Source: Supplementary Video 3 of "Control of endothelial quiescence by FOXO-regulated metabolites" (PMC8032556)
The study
The authors use cultured human umbilical vein endothelial cells (HUVECs) and mice to test how the transcription factor FOXO1 and certain metabolites, among them S-2-hydroxyglutarate (S-2HG), affect endothelial cells.

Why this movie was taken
It is the control for a scratch-wound assay; a companion movie shows cells given S-2HG. HUVECs were grown overnight in a 96-well plate (10,000 per well), a uniform scratch was made with a wounding tool, and the cells were washed and filmed in full growth medium with 10% serum on an IncuCyte live-cell imager. The control is probably the solvent DMSO; the caption says only 'control'. Bright-field, single panel, no fluorescent markers; the scratch runs horizontally across the field. The printed clock (day, hours:minutes) runs from 0:00 to 22:40, so frames are about 20 min apart, although the methods state hourly images. No scale bar is visible.

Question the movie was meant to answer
How do untreated endothelial cells behave after a scratch, and how does the scratched area change, if at all, over time?

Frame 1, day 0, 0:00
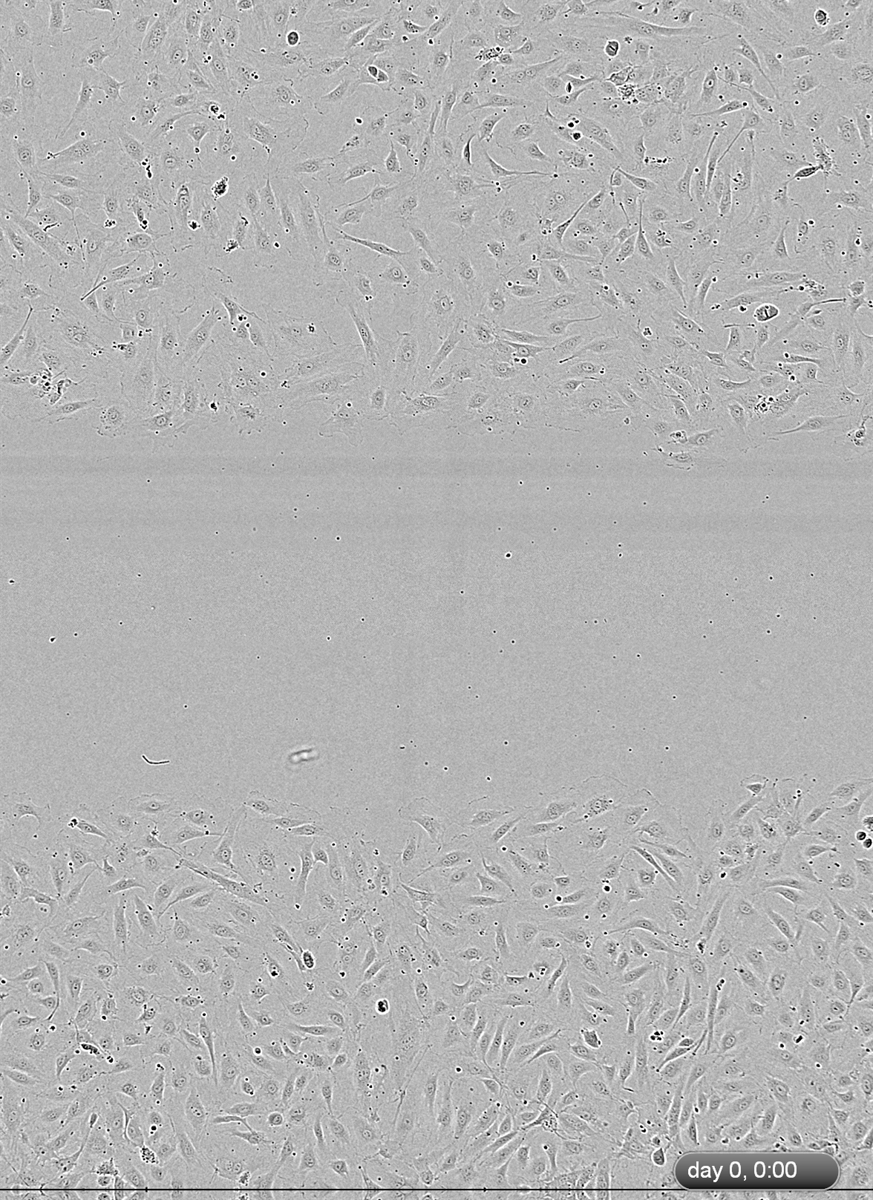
These are human umbilical vein endothelial cells, which in a vessel form the single-cell lining. In culture they spread into a flat monolayer, held to one another by VE-cadherin junctions and to the substrate by integrins. In an intact endothelium, contact with neighbours restrains movement and division. A scratch removes those neighbours on one side, and in other endothelial wound studies the edge cells respond by extending Rac- and actin-driven lamellipodia and crawling into the space, with followers coupled through junctions. Serum growth factors support both migration and proliferation, so any closure here could draw on both. As the control, this well sets the baseline against which S-2HG will be judged.

At time zero the wound is fresh: two endothelial sheets face each other across a cell-free strip about a third of the field's height, holding only small debris. The sheets are well populated but not tightly cobblestoned; polygonal and spindle-shaped cells lie in mixed orientations, with no shared alignment toward the gap. Some edge cells already have thin, broad margins facing the bare surface, perhaps early lamellipodia, though a still frame cannot show whether they are advancing. The scattered rounded, refractile cells could be dividing, dying or scratch-damaged; later frames may separate these.

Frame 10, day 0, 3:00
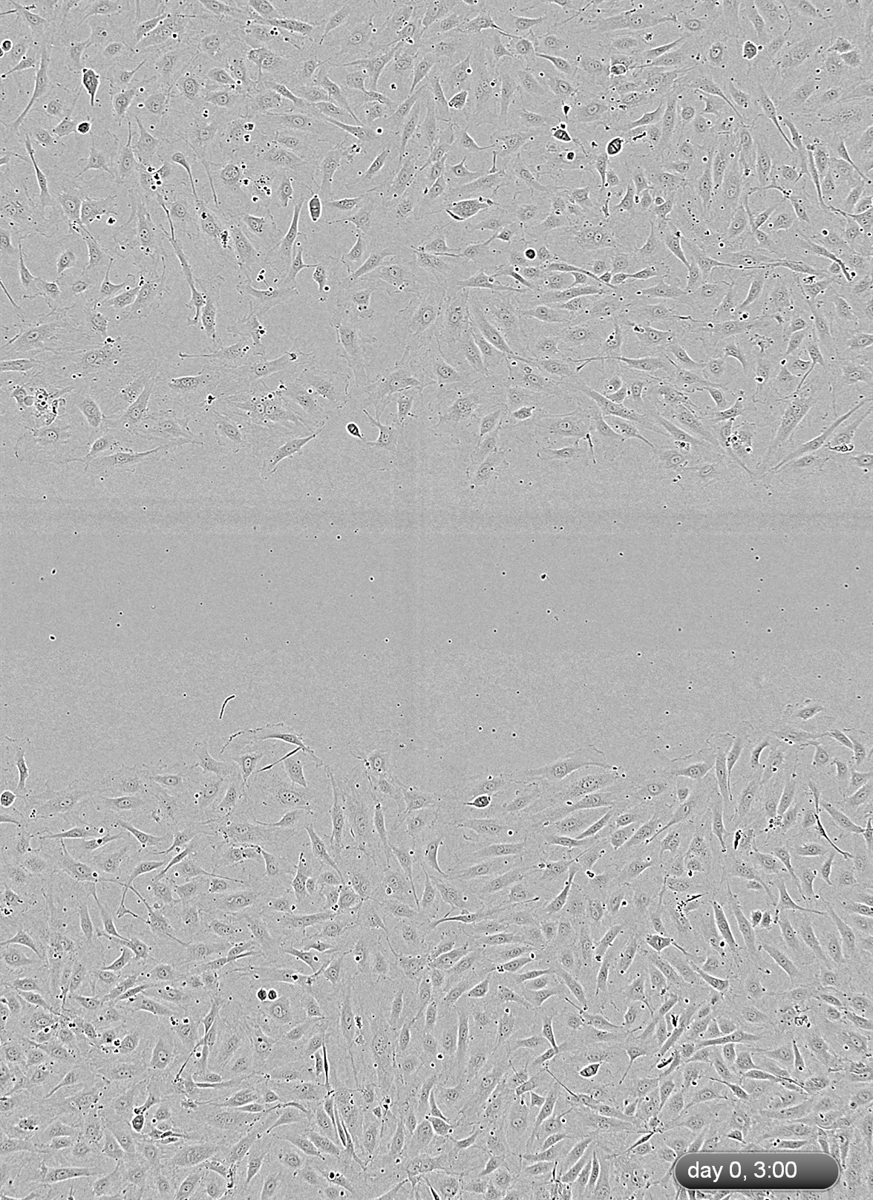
Both endothelial sheets have begun to migrate into the wound, and the cell-free strip is roughly a fifth to a quarter narrower after three hours. The advance is already visible in the first hour or so, so there is no long lag. This is too fast for division alone to explain, and the edge cells are spreading and crawling. The lower sheet leads: its front has advanced further than the upper one, while fixed debris in the gap stays in place, so this is migration and not a shift of the field. Its front is uneven, with a few leaders stretched ahead. Near the edges, groups of cells have become spindle-shaped and lie side by side at an oblique angle to the wound, which suggests coordinated movement, probably through junctional coupling, though junctions are not visible here.

Many of the rounded, refractile cells now look mitotic: some show a dark bar like a metaphase plate, they come and go within about an hour, and paired round daughters appear. Most lie within the sheets, but some stand at or just behind both wound edges, so division may add cells at the migrating fronts as well as behind them.

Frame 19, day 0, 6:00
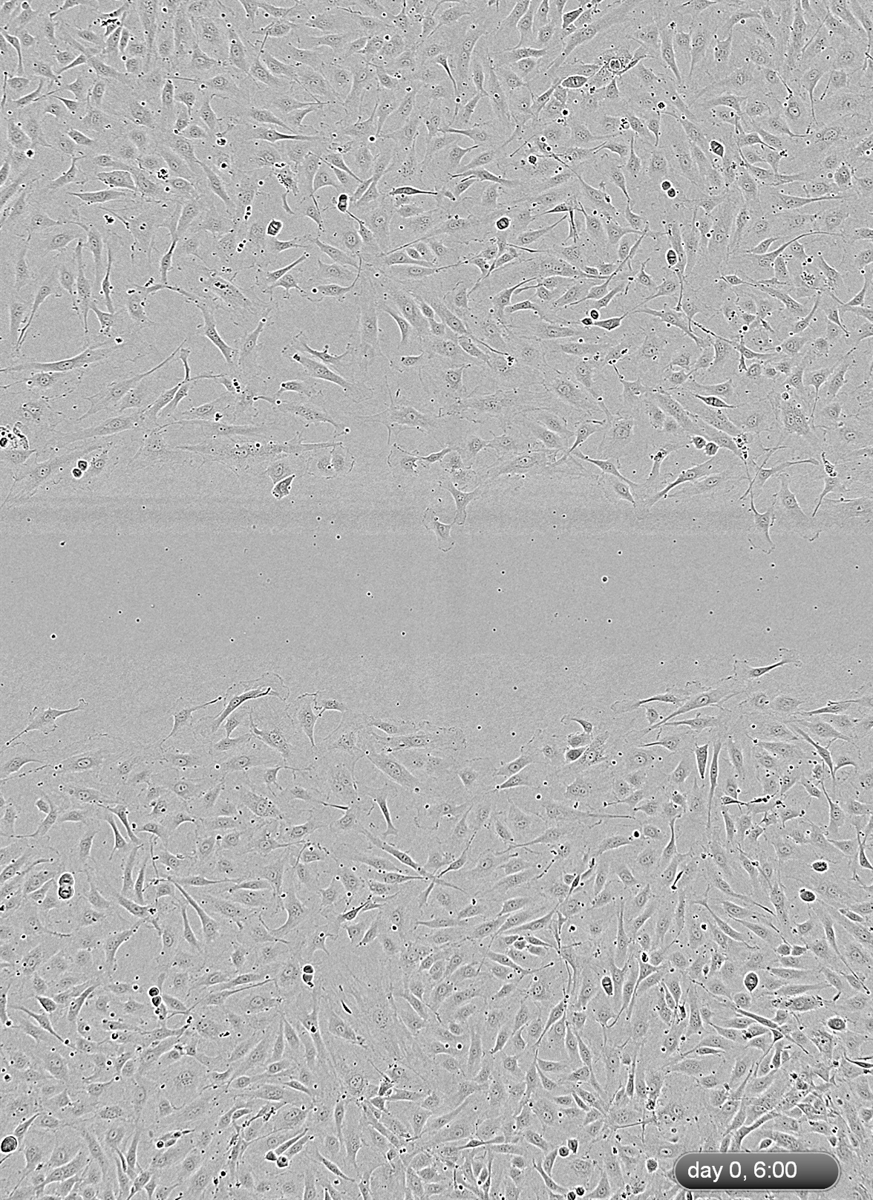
Both endothelial sheets keep migrating at a roughly steady pace, and the cell-free strip is now about half its original width. The upper sheet now clearly contributes too: its edge has put out separate leaders with broad, thin margins, probably lamellipodia. Behind them the cells are spread thin with bare patches between them, so this side advances as a loose, partly connected stream rather than a tight sheet. Leaders do not move straight ahead: at the lower front one reached far into the gap around 5:00, then appeared to swing round to lie along the edge by 6:00. Open space probably biases crawling, while the surrounding front catches up.

Division at the edge can now be followed through. A cell at the lower front rounded up by 5:00, showed a plate-like bar at 5:20, and left what look like two spreading daughters by 6:00. Mitosis briefly halts such a cell's crawling but adds cells at the edge; crawling still probably accounts for most of the closure.

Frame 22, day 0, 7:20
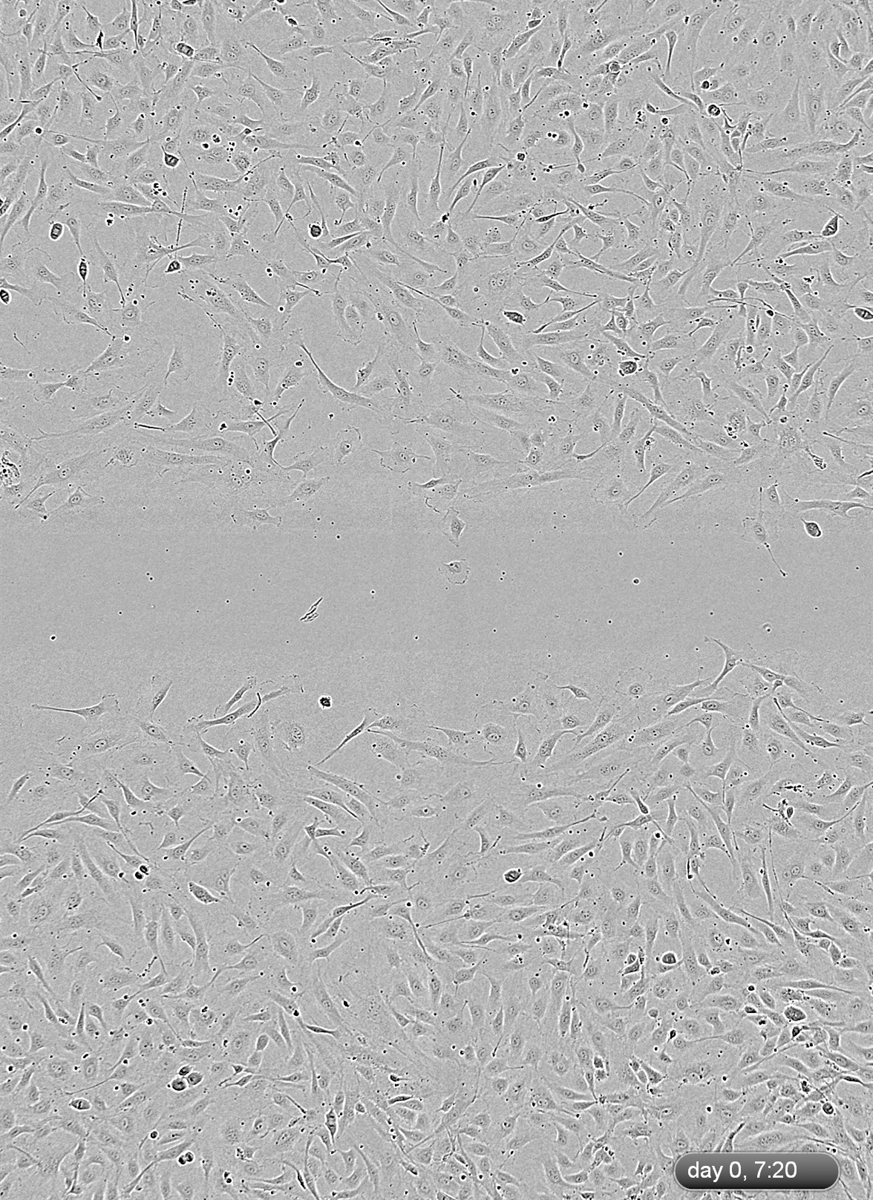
Both endothelial sheets keep crawling into the wound, and the remaining strip has narrowed modestly. The upper front now shows how loosely its leaders are tied to the cells behind. Near its middle, a leader stretched out into the gap through 6:40 and 7:00. By 7:20 the same cell, recognisable by a particle it carries, lies alone on bare substrate, rounder and with a broad, crescent-shaped margin facing the open gap. It has lost its stretched form but not its front: probably its rear let go and the body shortened while the lamellipodium kept pointing into open space. Farther along, another leader remains drawn out, with a thin process reaching into the gap. The lower front advances more evenly, its leaders backed by closely spaced spindle cells.

Division continues alongside migration. In the lower sheet, a cell round at 6:40 is a pair by 7:00 and no longer stands out as rounded at 7:20, consistent with rapid respreading. At the upper edge a spread cell has just rounded, probably entering mitosis, though detachment or death is not excluded.

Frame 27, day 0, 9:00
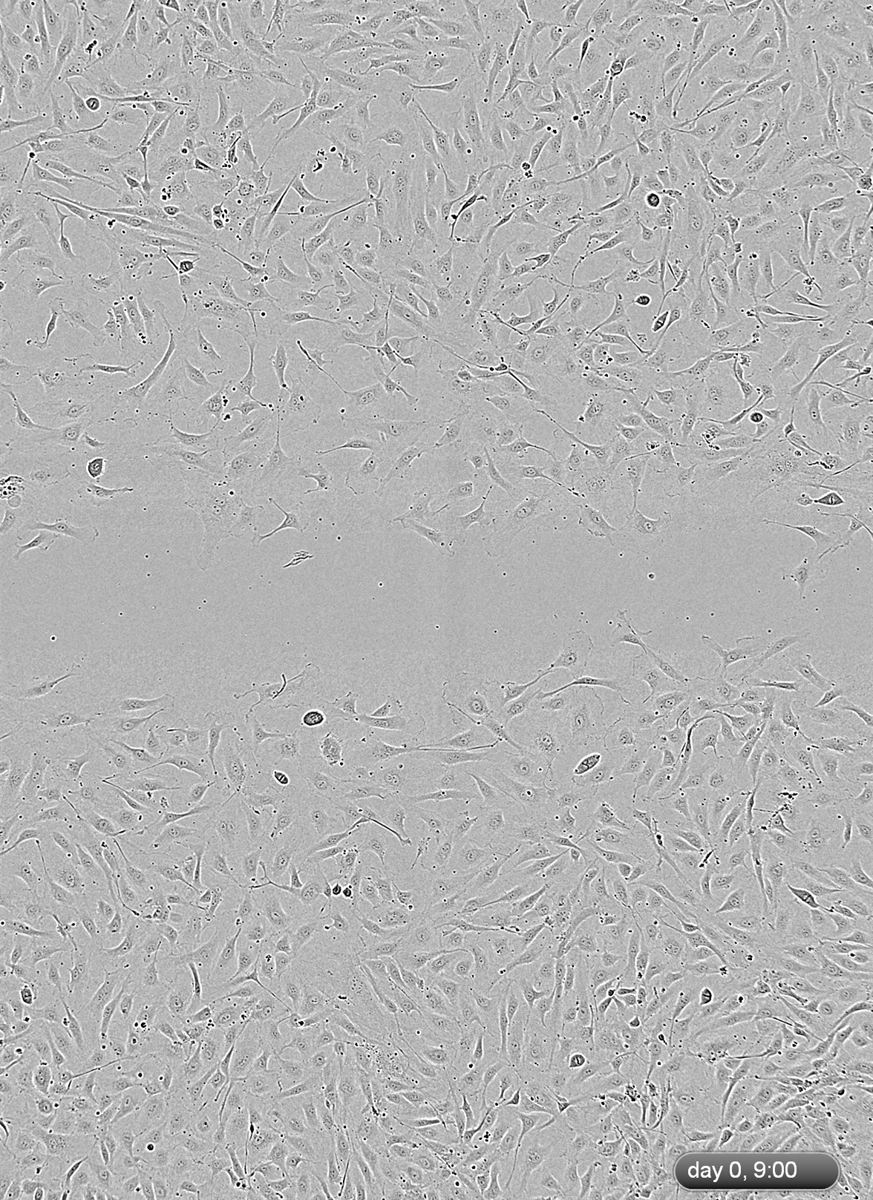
The endothelial sheets are still closing the wound by crawling, and the strip has narrowed by roughly another fifth. Part of the lower front that had lagged has sent its own leaders forward, while a stretched leader of the upper front has advanced opposite it. Where they are closest, the two sides lie about one cell length apart, but have not met.

The detached cell from my last note did not stay alone. By 7:40 a follower of the upper front had extended a thin process to it and it lay spread sideways; by 8:00 the two appeared joined, and by 8:20 its body had been drawn back toward the front, where it remained as an oblique spindle with a thin margin still facing the gap at 8:40. Renewed contact therefore coincided with the retreat, perhaps through tension between the cells or cadherin-based repolarisation, so being tied to followers can hold a leader back as well as steady it.

The rounded cell at the upper edge appears paired at 7:40, favouring mitosis over death. In the lower sheet near the front, another showed a plate-like bar at 8:20 and two daughters at 8:40, which had respread by 9:00. Fresh rounding there means division still supplies cells close to the gap.

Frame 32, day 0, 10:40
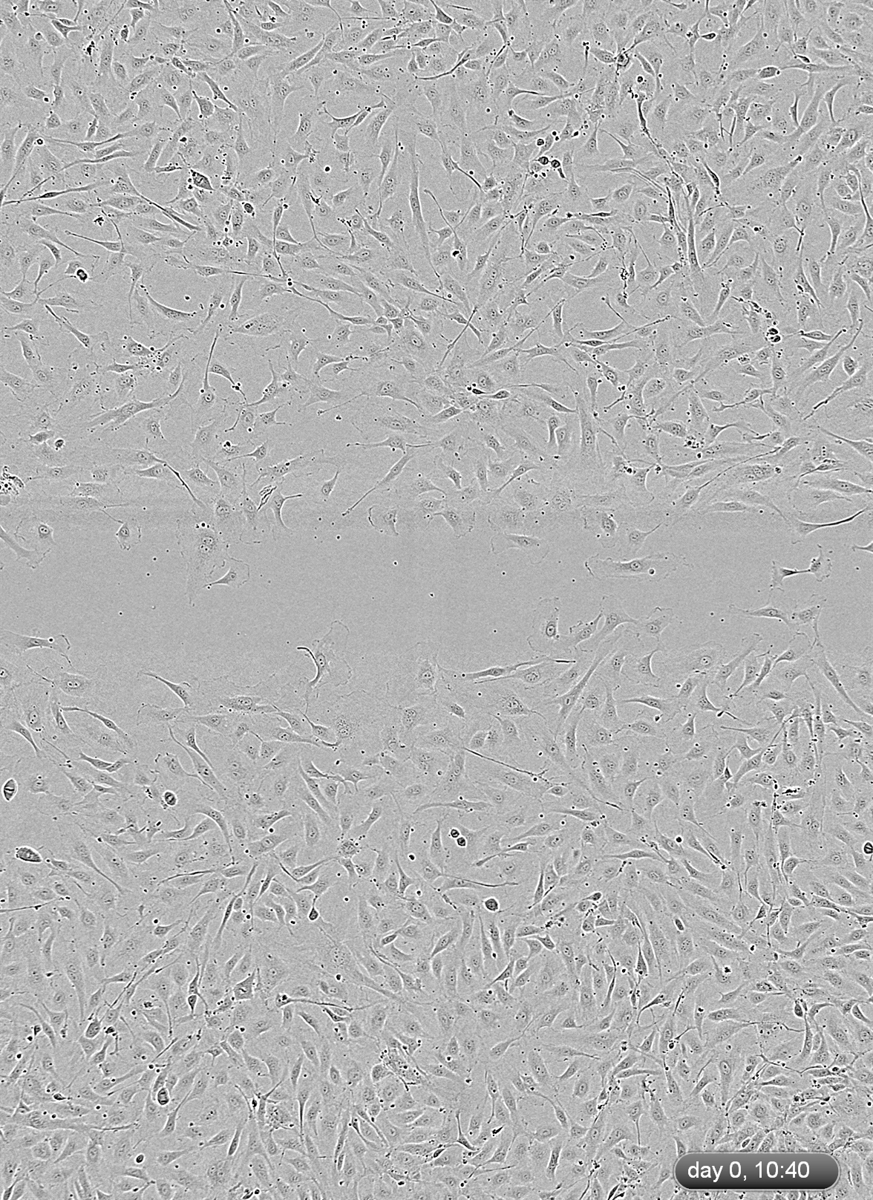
The endothelial cells now combine proliferation and migration inside the wound itself. A leader of the upper front that had crawled ahead on nearly bare substrate was still spread at 9:40, rounded up at 10:00, became a pair at 10:20 and was respreading as two daughters by 10:40. It barely advanced meanwhile, consistent with mitotic cells dismantling most adhesions and lamellipodia, but it left two cells where there was one. Serum-driven division therefore does not depend on a crowded sheet.

Around it, crawling keeps closing the strip, now roughly a quarter narrower but unevenly so. Near the dividing leader the two sheets lie less than a cell length apart, with contact possible but unproven; elsewhere a clear strip remains. In the lagging stretch of the lower front, a leader has fanned out a broad, thin margin, probably a lamellipodium, while its body has moved little, so protrusion can outpace translocation. Just behind that front, the two cells still rounded at 9:00 were paired by 9:20, confirming mitosis.

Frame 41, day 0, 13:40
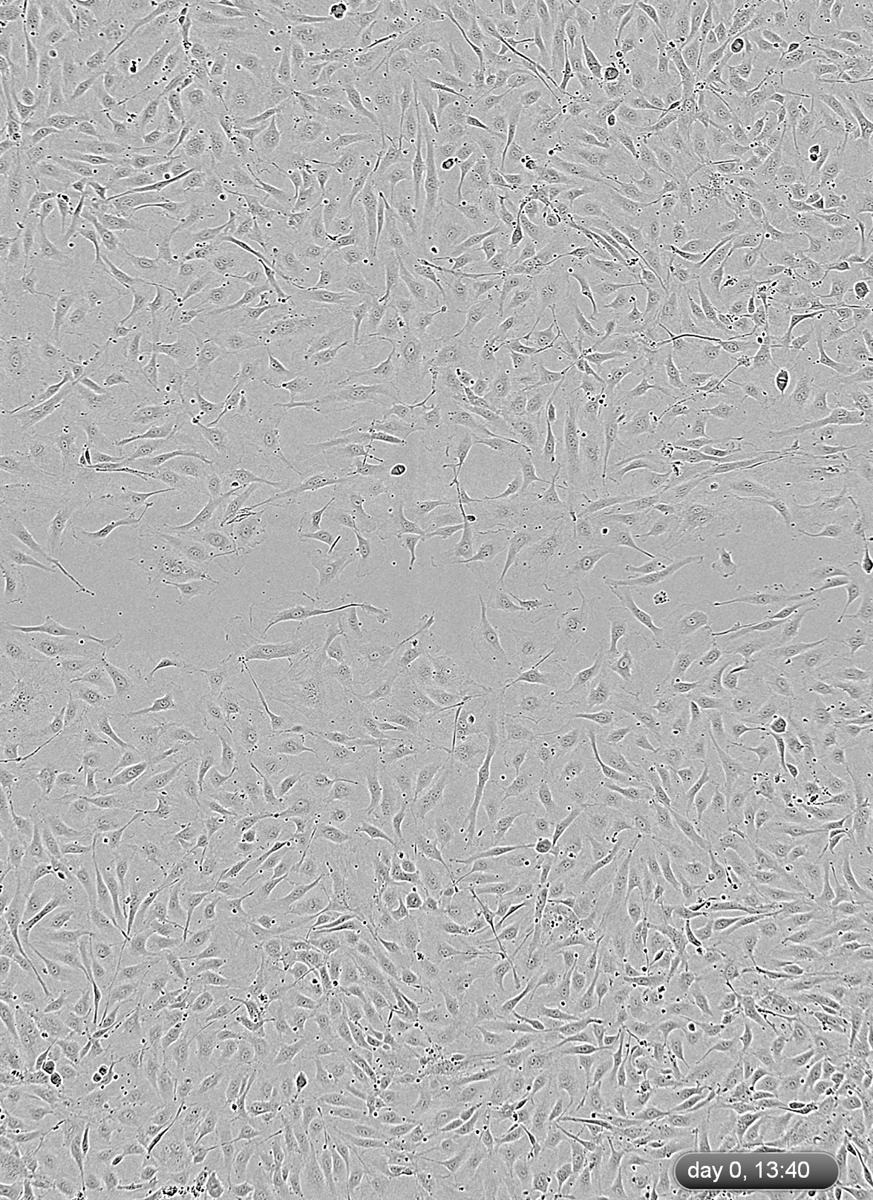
The endothelial sheets are now merging across part of the wound, so closure is passing from crawling into open space to filling a shared, loosely packed layer. Across one half, cells from both fronts interleave until no clear boundary remains. Toward the other end, a strip about one cell length wide persists. Where cells meet, VE-cadherin contacts probably begin to restrain lamellipodia, but junctions are not visible and bare patches remain.

In the lagging lower stretch, the fan-shaped leader apparently extended into the gap by 11:40, then turned to lie along it from 12:20 onward. Here protrusion gave only modest net advance, again showing that open space does not hold a leader on course.

Division still supplies the gap: a cell at the upper front was round at 12:20, paired at 12:40, and no longer conspicuously rounded at 13:00. In the merging region a cluster of small round bodies has been present since 13:00 without flattening, more like a blebbing, dying cell than a division, though settled debris is not excluded.

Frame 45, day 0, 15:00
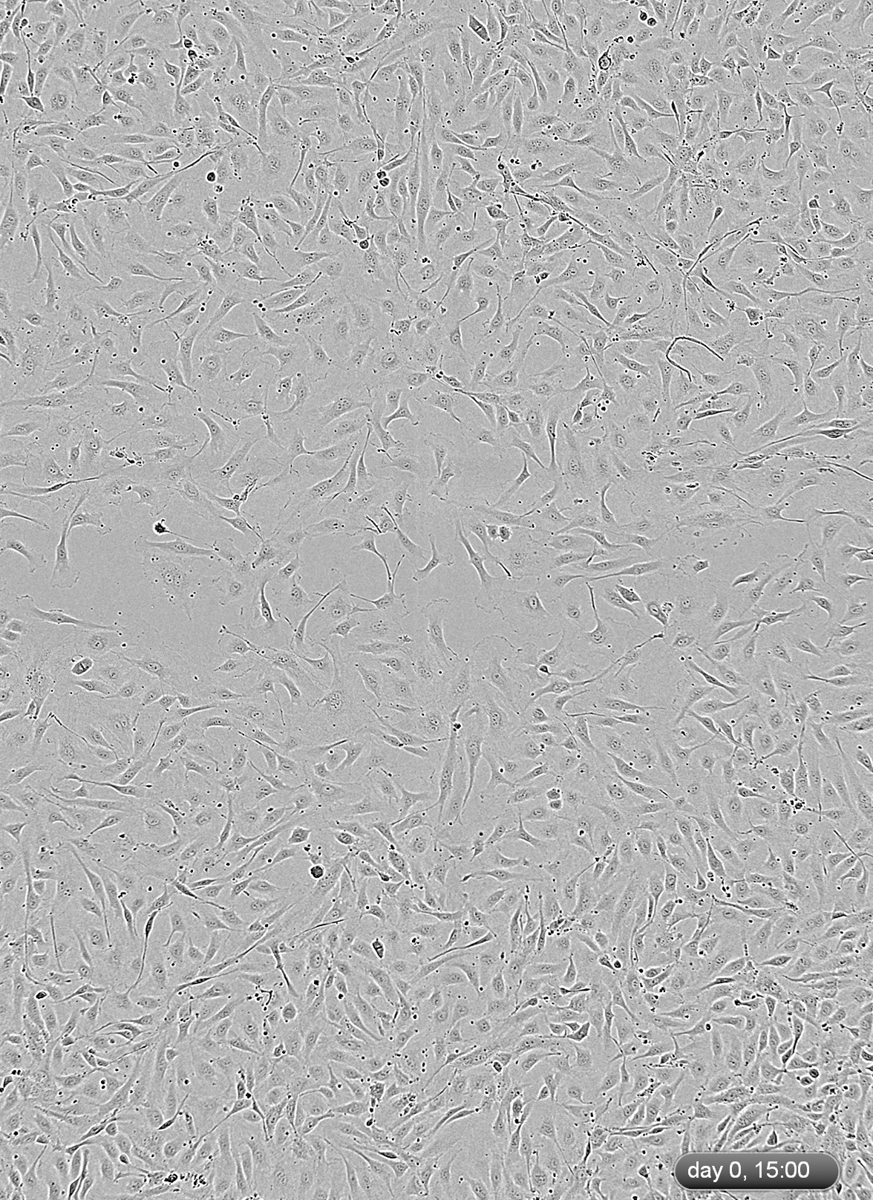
The endothelial cells are filling in the wound rather than advancing as two fronts: cells now bridge more of the former gap, and the open strip is increasingly confined to one end, with bare patches elsewhere. Closure there is slow. A broad, granular cell ahead of the upper sheet has barely moved despite its wide margin, and an elongated lower-edge cell still lies along the gap rather than crossing it. With few leaders pointed into this pocket, spreading without persistent polarity probably gains little ground.

Division remains brisk. Just behind the lower front, one cell with a metaphase-like bar at 14:00 became two by 14:20, and two other cells rounded at 14:20 were pairs by 14:40; most daughters respread quickly. In the merging region, a cell condensing at 14:40 appears paired at 15:00, so meeting neighbours in this loose layer has not stopped proliferation.

The cluster of small round bodies persists without respreading, favouring death or debris over mitosis.

